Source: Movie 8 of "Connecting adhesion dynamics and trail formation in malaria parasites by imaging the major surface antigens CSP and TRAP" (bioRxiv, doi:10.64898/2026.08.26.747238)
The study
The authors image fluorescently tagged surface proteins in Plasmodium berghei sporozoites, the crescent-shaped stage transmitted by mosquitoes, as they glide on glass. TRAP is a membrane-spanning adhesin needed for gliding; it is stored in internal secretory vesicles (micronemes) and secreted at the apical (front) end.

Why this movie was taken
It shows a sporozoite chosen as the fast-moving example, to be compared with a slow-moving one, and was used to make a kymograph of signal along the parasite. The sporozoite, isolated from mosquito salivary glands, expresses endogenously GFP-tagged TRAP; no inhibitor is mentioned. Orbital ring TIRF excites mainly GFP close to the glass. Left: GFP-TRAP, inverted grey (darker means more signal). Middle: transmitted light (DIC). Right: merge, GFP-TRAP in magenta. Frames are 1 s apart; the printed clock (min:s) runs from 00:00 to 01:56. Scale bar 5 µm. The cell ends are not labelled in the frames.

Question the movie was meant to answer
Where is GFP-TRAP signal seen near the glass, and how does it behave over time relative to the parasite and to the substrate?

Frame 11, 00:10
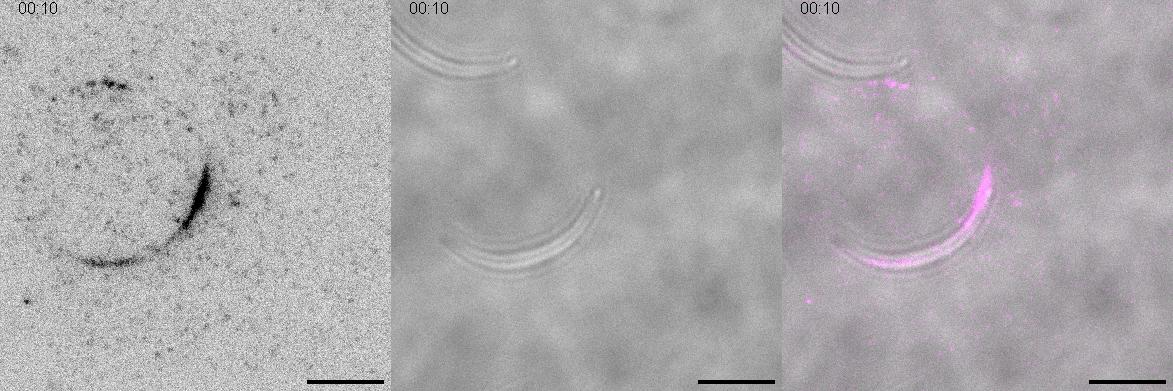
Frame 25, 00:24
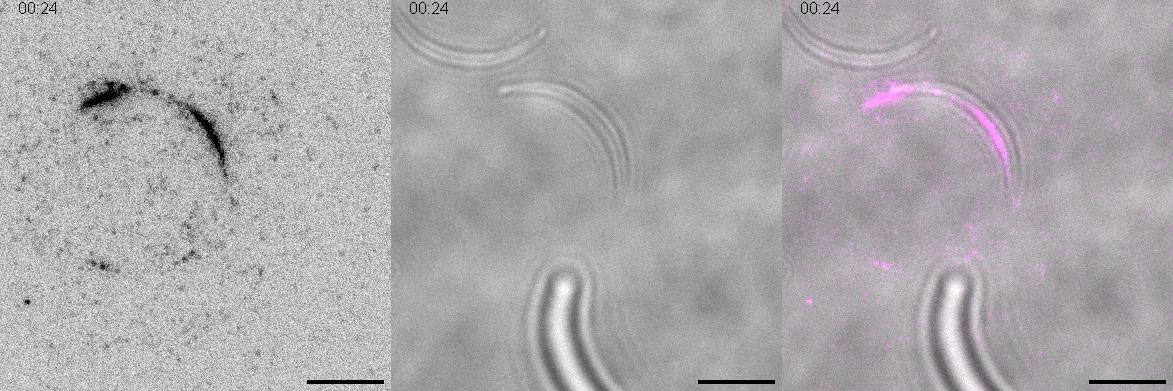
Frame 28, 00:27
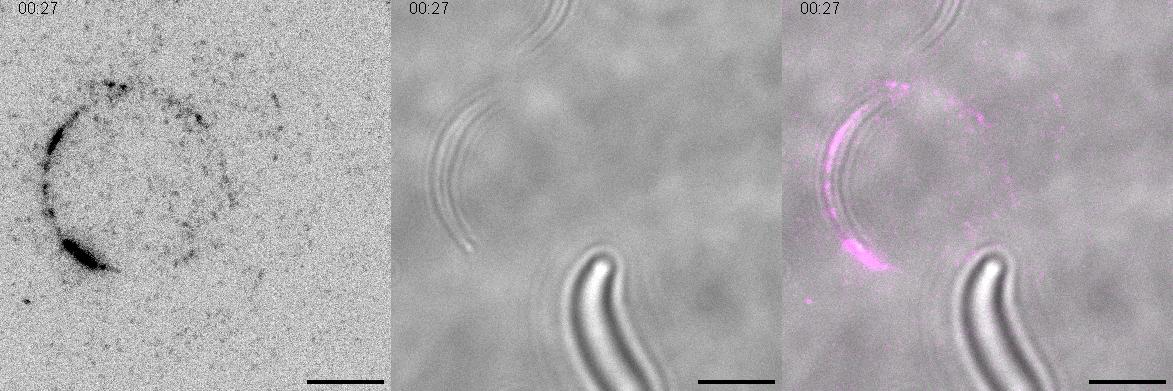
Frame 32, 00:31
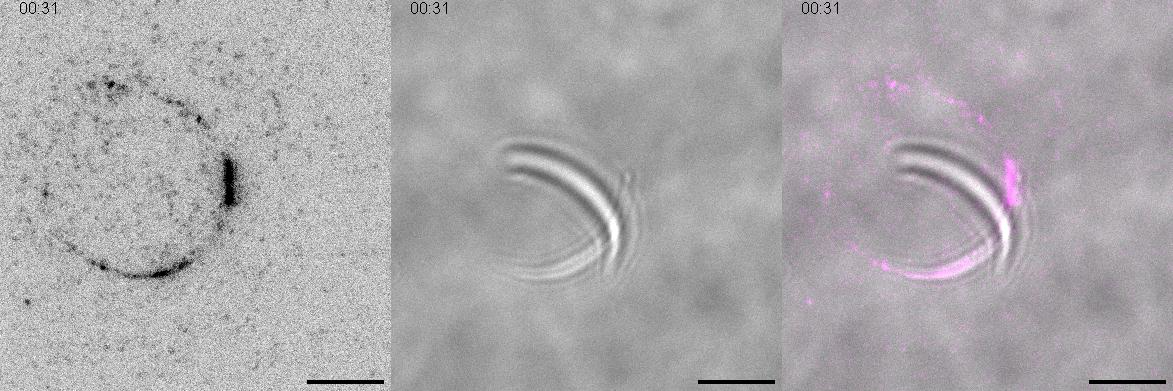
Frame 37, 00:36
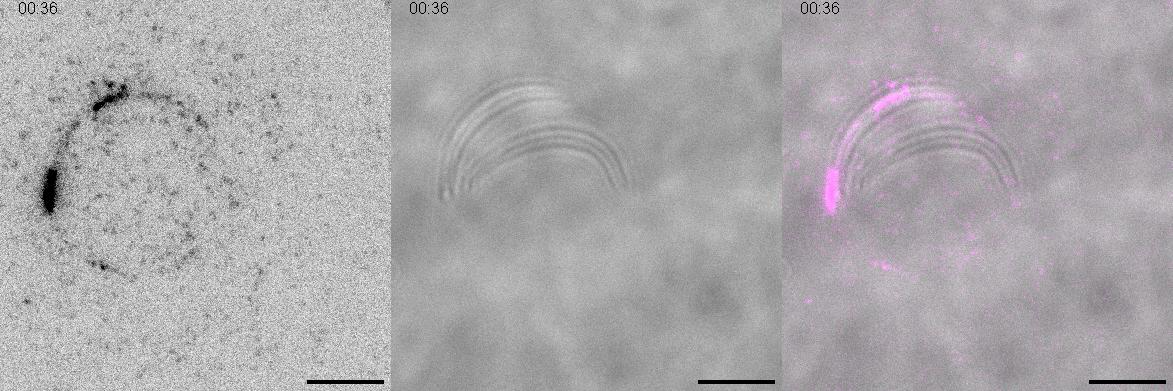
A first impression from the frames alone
Slow phases often coincide with a weakened rear TRAP footprint, and speed recovers as the rear or middle returns. Seen in frames: the rear signal is thin, beaded or nearly absent in several slow phases (about 00:37, 00:51, 01:08-01:10, 01:17-01:20, 01:25-01:28, 01:41). At 01:09 and 01:19 almost only the apical pool remains. After the first of these the cell jumps, and by 01:12 TRAP runs almost continuously along it. The match is imperfect: the rear is present at 00:42 and 01:44 and long and dense at 01:51, although the cell is slow. Inference: an apical contact alone may hold the cell but drive it poorly, with fast gliding needing a second engaged zone. This differs from a simple model in which a sticky rear is the brake. Reverse causation is possible, because a blocked apex could tilt the body off the glass.

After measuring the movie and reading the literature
Parasite slows when its body leaves the glass
In one gliding malaria parasite, all four of its deepest slow-downs came with loss of rear and middle TRAP signal, probably because the body lifted off the glass, but outside those moments the rear signal did not follow speed.

A malaria sporozoite circles on glass while TIRF shows GFP-TRAP near the surface. The first reader proposed that slow phases coincide with a weak rear footprint, and that one apical contact drives the cell poorly.

The general claim failed its test. Across the movie rear signal and speed are unrelated (rho 0.10, shift p=0.44), and remain so without the deep episodes (-0.11). Of six phases listed, three are deep, two mild, and one, at 01:41, is not slow. Speed returned before the rear signal in two of three recoveries, and several late slow frames have a bright rear. The first half of the movie does show a weak positive relation (0.28, p=0.03), which the second half does not.

A narrower pattern survives. At four of four minima (frames 18, 70, 80 and 88) the rear signal is lower than in every frame from other laps at the same position, and so is speed; the middle signal is lowest at three of four. The loss is therefore not specific to the rear.

What causes it is untested. The body is unusually bright in DIC at three of four minima, consistent with rising out of focus, and rear signal falls as DIC brightens (partial rho -0.46). Frame 88 does not show this clearly, and outside the episodes DIC brightness is unrelated to speed. By eye, a second parasite touches at the start of three of four episodes, but frames 17-19 show no contact. When I counted frames with a body ahead of the tip, 12 of 17 were not slow. I therefore no longer say that collision explains the slowing. Lifting may itself slow the cell by removing its second contact, which would partly vindicate the first reader.

One other movie agrees in part: in Movie 6 the whole footprint, including the apex, vanishes while DIC brightens and the cell slows, with 33 of 125 frames tracked. Movie 9 could not be tracked, and what was tracked has the opposite footprint-DIC sign.

The source paper plots this cell's fading posterior band (Fig 4F) and considers posterior signal potentially ER. Fig 6A plots intensity against speed for another cell. Neither addresses lifting. The nearest opened paper, PMC12583564, already shows that sporozoites unable to form a second adhesion do not glide productively. PMC12884444 supports rear adhesion as a brake.

What is left is a coincidence in four moments of one cell, plus a link between mid-body signal and speed (partial 0.32) that blur could produce. Height-resolved imaging of isolated cells would decide.

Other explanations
1. Losing the second engaged zone is itself what slows the cell (first reader), about 25%. For: 4 of 4 minima in frames 18, 70, 80, 88; middle-speed correlation; one episode without contact; apical-only recontact in Movie 6 is slow (0.3-0.7 um/s). Against: no rear-speed relation outside episodes; speed returns before the rear in 2 of 3. It overlaps with lifting: lifting may act by removing that zone.
2. Collision blocks the tip and tilts the body (reverse causation), about 40%. For: contact in 3 of 4 episodes. Against: frames 17-19, 88-89, and 12 of 17 body-ahead frames not slow.
3. Rear as brake, about 5% as an explanation of these episodes. For: frames 105-111 slow with bright rear; published traction data. Against: rho only -0.11.
4. Imaging or lap-position effects: angle plus trend explains half the rear variance (R2 0.50) and may explain the mild phases; same-angle comparison excludes lap position for the four minima. Motion blur may explain the middle-speed correlation: apical width also rises with speed (partial 0.29-0.35), while leading-edge width does not clearly (0.18, p=0.09).
5. Chance: four episodes in one cell.

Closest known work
Nearest, PMC12583564 (opened): RICM; gliders form a front adhesion, grow it, dissolve it at the rear; patch gliders cannot enlarge it or form a second. Same: one adhesion goes with unproductive movement. Differs: mutants and RICM, no live TRAP.
PMC12884444 (opened): traction highest at the rear, force drops precede speed peaks. Same: adhesion against instantaneous speed. Differs: force, and supports rear as brake.
PMC5438254 (opened): cells held at one or both ends scored as not continuously moving; rear release failure slows gliding.
PMC3406075: abstract only. Munter 2009: read only as cited.
Left as new: only that four brief slow-downs within one fast wild-type-like cell coincide with rear and middle GFP-TRAP loss.

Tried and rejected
Rear-speed lags -4 to +4 s: largest |rho| 0.20. Ten-degree sub-bands: outside episodes, partial rho 0.34, 0.16 and 0.30 for bands at 30, 40 and 50 degrees; -0.15 to 0.11 from 60 degrees back. My earlier statement that contact explains the slowing was weakened by the base-rate test in a check, and 'artefact' was withdrawn. Movie 9 tracking failed. Bright DIC near frame 32 is a floating cell and was excluded in a check.

